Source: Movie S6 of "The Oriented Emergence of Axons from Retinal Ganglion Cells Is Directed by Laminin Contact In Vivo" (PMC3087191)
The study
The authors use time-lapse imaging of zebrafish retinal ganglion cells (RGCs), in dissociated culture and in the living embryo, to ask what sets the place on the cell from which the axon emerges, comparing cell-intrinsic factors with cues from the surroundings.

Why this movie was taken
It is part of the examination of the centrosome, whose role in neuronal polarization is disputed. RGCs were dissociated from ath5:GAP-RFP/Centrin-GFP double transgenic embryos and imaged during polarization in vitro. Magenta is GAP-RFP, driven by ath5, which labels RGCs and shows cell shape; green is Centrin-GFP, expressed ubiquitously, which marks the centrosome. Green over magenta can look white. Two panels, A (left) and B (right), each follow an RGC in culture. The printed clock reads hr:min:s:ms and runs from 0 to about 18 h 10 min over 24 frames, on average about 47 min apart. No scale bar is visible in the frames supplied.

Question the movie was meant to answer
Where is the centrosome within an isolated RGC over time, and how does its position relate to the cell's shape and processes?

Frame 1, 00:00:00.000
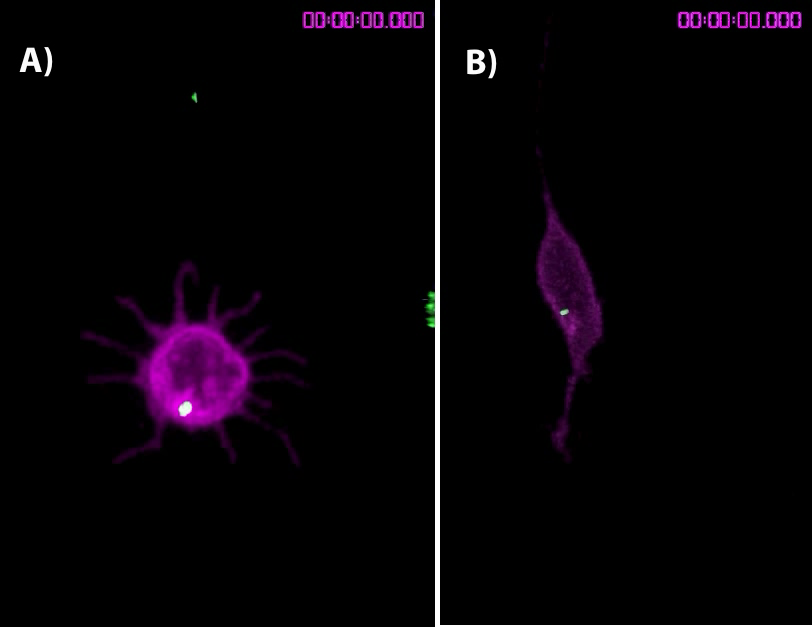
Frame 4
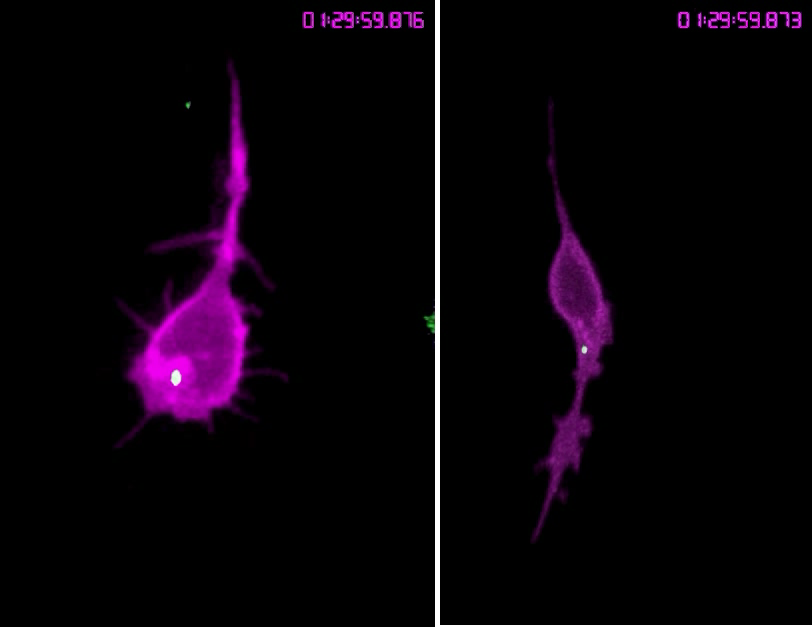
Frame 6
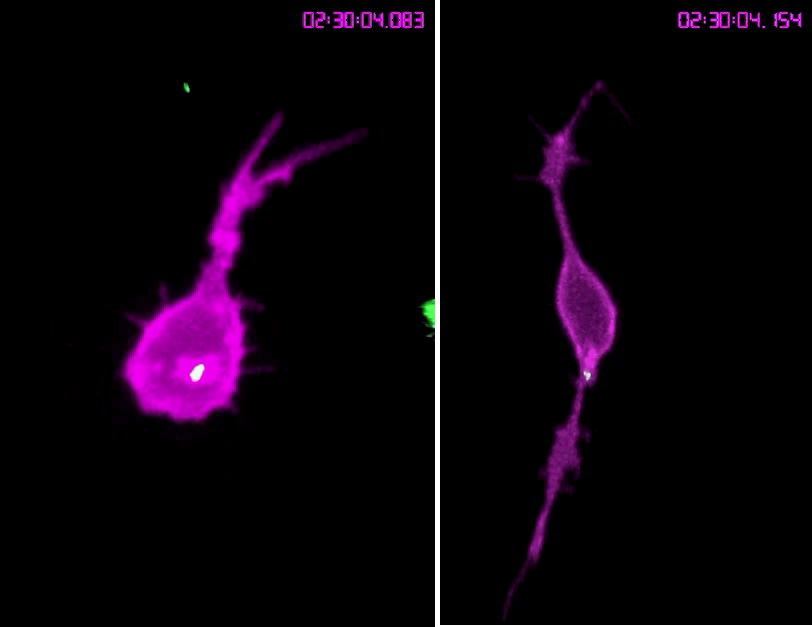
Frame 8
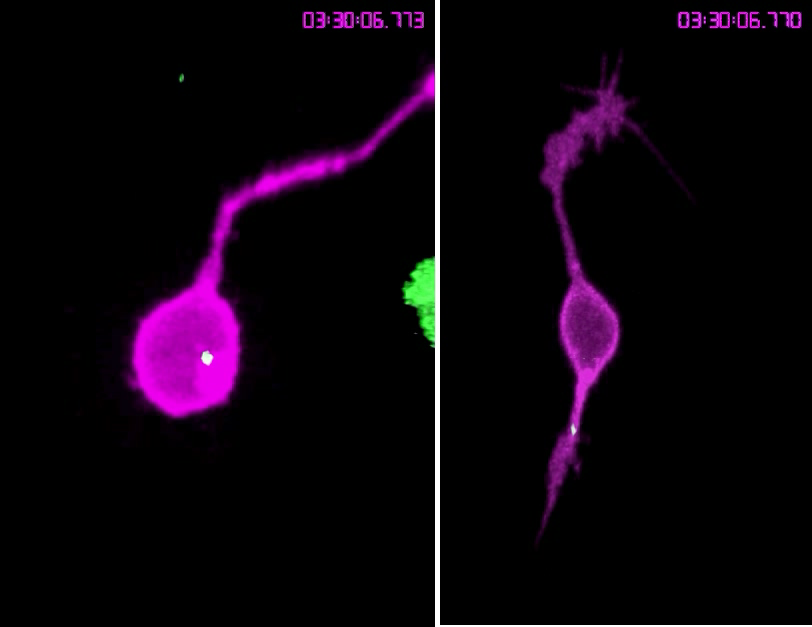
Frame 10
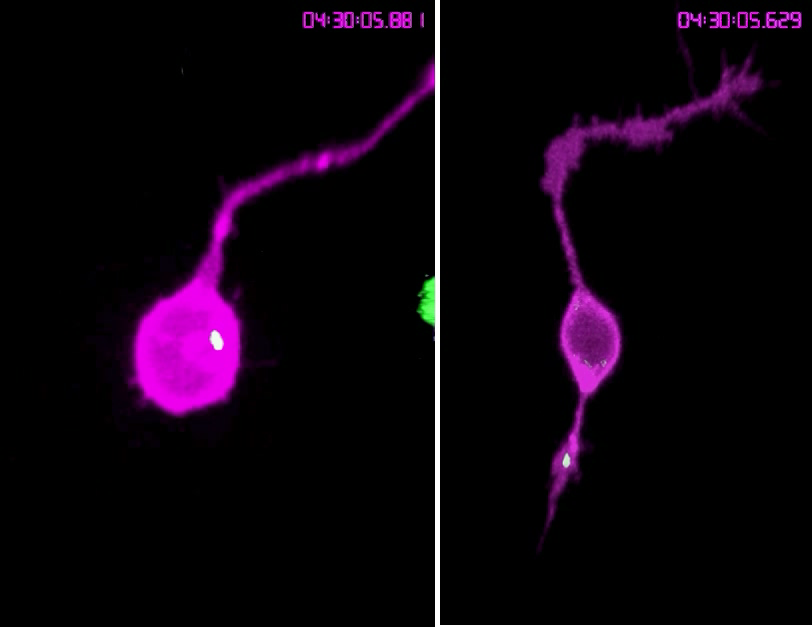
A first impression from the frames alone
In both cells the favoured process grows from the pole away from the centrosome, hinting at an opposite bias rather than no relationship. Seen: A's centrosome lies roughly opposite its thick process when that process appears at 1:30, and still in the rear at 2:30. B's is on the lower side from 1:30 to 7:09 while the upper process becomes dominant. Known: in the retina the axon forms basally, opposite the apical centrosome. Inference: dissociated cells might retain a memory of apical-basal polarity. Limits: only two cells, B was already bipolar at the start, B's centrosome faces the upper process at 1:00, and A's crosses freely after emergence.

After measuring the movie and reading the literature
Centrosome opposite new process, but no proven bias
In one of the two cultured retinal neurons the centrosome sits opposite the new axon-like process when it first appears, but it reaches the process base about 90 minutes later, the other neuron does not fit the claim, and the authors' own count of 33 cells finds no lasting preference.

The claim is that in both cultured ganglion cells the favoured process grows from the pole away from the centrosome. It holds in 1 of 2. The test it needs, the centrosome angle at emergence in many bead-free cells, cannot be run on these movies, and the nearest published test found no bias.

In the retina, a ganglion cell keeps its centrosome apically while its axon grows basally (PMC1636330). The first reader asked whether isolated cells remember this layout.

In cell A the observation is real. When the thick process appears at 1:30 the centrosome is 157 degrees away, and 179 degrees at 2:00. It had been in the rear half from the start. It is a clear off-centre spot with little saturation then. The layout is brief: 135 degrees at 2:30, 1 degree at 3:00, then repeated crossings. From 3:00 it is within 45 degrees of the process in 9 of 17 frames and opposite in 2.

Cell B goes against the claim at first. It was already bipolar. While the centrosome was mostly low, the lower process grew to the panel edge by 2:30 and the upper one drew back; only then did the upper one take over, with the centrosome still low until 9:09. That later phase does fit the reader's description, and does not fit free wandering well.

Movie S9 adds one emergence: about 142 degrees at bead contact, 54 degrees half an hour later, at the base after an hour. But the bead set the direction, and the centrosome had moved to the far side only within the previous hour or so. Two angles this opposed arise by chance about 5% of the time, before allowing for selection after the fact.

The paper prints A's layout in Fig 4A. Fig 4C counts 27.3% of 33 cells on the axon side and 27.3% opposite, P = 0.95. Those cells had long axons, so a brief bias at emergence is not excluded. The Discussion leaves open an intrinsic polarity independent of laminin, argued from another marker.

Seen: one bead-free cell with a rear centrosome at emergence. Inferred, about 75%: a wandering centrosome caught at the rear by chance, perhaps then drawn to the dominant process. Memory of apical-basal polarity gets about 12%. No cause was tested. Both ideas are already in a 2013 review (PMC3728923). What remains new is only the angle at emergence, at two cells. Scoring the last frame before emergence in 20 or more round cells, without beads and with an apical marker, would decide it.

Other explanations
1. Residual apical-basal polarity, so the axon starts opposite the old apical (centrosome) pole: about 12%. For: A's steady rear position for 1.5 h before emergence, the S9 cell, the in vivo layout, and B's upper process after 2:30. The paper itself leaves open a laminin-independent intrinsic polarity, though argued from Kif5c560 and in vivo behaviour. Against: in S9 the centrosome was near centre on the bead side in frame 1 (0.24 of radius, about 39 deg away) and on the far side only 30 min later; the bead set direction; B's centrosome-side process grew first; no apical marker; in the lama1-morphant cell in vivo the centrosome leaves the apical process.
2. Geometry: the nucleus fills most of the soma, and a new process may pull it forward, leaving the centrosome briefly behind: about 10%, overlaps with the main explanation. For: in A and S9 the centrosome appears between nucleus and membrane. Against: A's centrosome was already rearward before the process appeared. No nuclear label, so not measured.
3. Imaging artefact (projection, drift, saturation, another cell's centrosome): about 3%. The spot is bright, single and inside the outline; depth is not resolved.
4. A strong persistent rear bias: essentially excluded after extension. Rear quadrant 9 of 33; exact 95% interval 13-46%; a true rear fraction of 0.5 gives 9 or fewer with P = 0.007. A rear fraction of 0.4 is not excluded (P = 0.09).

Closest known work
Nearest: PMC3087191 (source; passages and Figs 4, 5, 8 opened). Same cells; prints the layout, tests centrosome versus axon after extension and finds no bias. Left as new: only the angle at the instant of emergence, n = 2 here, undecided.
PMC1636330 (Zolessi 2006; passages opened): in vivo the centrosome stays in the retracting apical process while the axon extends on the opposite side (20 of 20 cells); cultured RGCs polarize after a plastic phase, but the passages read give no centrosome tracking in culture.
PMC3728923 (2013 review; passages opened): says a trace of apicobasal polarity may tether the RGC centrosome in vivo, and that the dominant process attracts the centrosome in other neurons. So both ideas are in print. It also cites axons forming opposite the leading process, including Distel 2010 in zebrafish, which my search did not find as an open paper.
PMC4823885 (RGC cilia; passages opened): states polarity determinants are apical in vivo but erratic in vitro; no axon-angle test in culture in the passages seen.

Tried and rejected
The ring-intensity process angle for frame 2 of A (no dominant process; a filopodium) was rejected. In B the frame-6 lower length (596) was rejected as the mask ran along the panel border; tip rows were used instead. In S9, small blobs beside the main spot were not used, and later frames with several green spots were left out. S7 WT was not counted as support, since its apical centrosome is the known in vivo state. The two-cell P value is a chance level, not a test. My first draft said the paper does not discuss intrinsic polarity; a check showed that it does, and this is corrected. Tests that cannot be run here: emergence angles in many cells, centrosome ablation, apical marker.

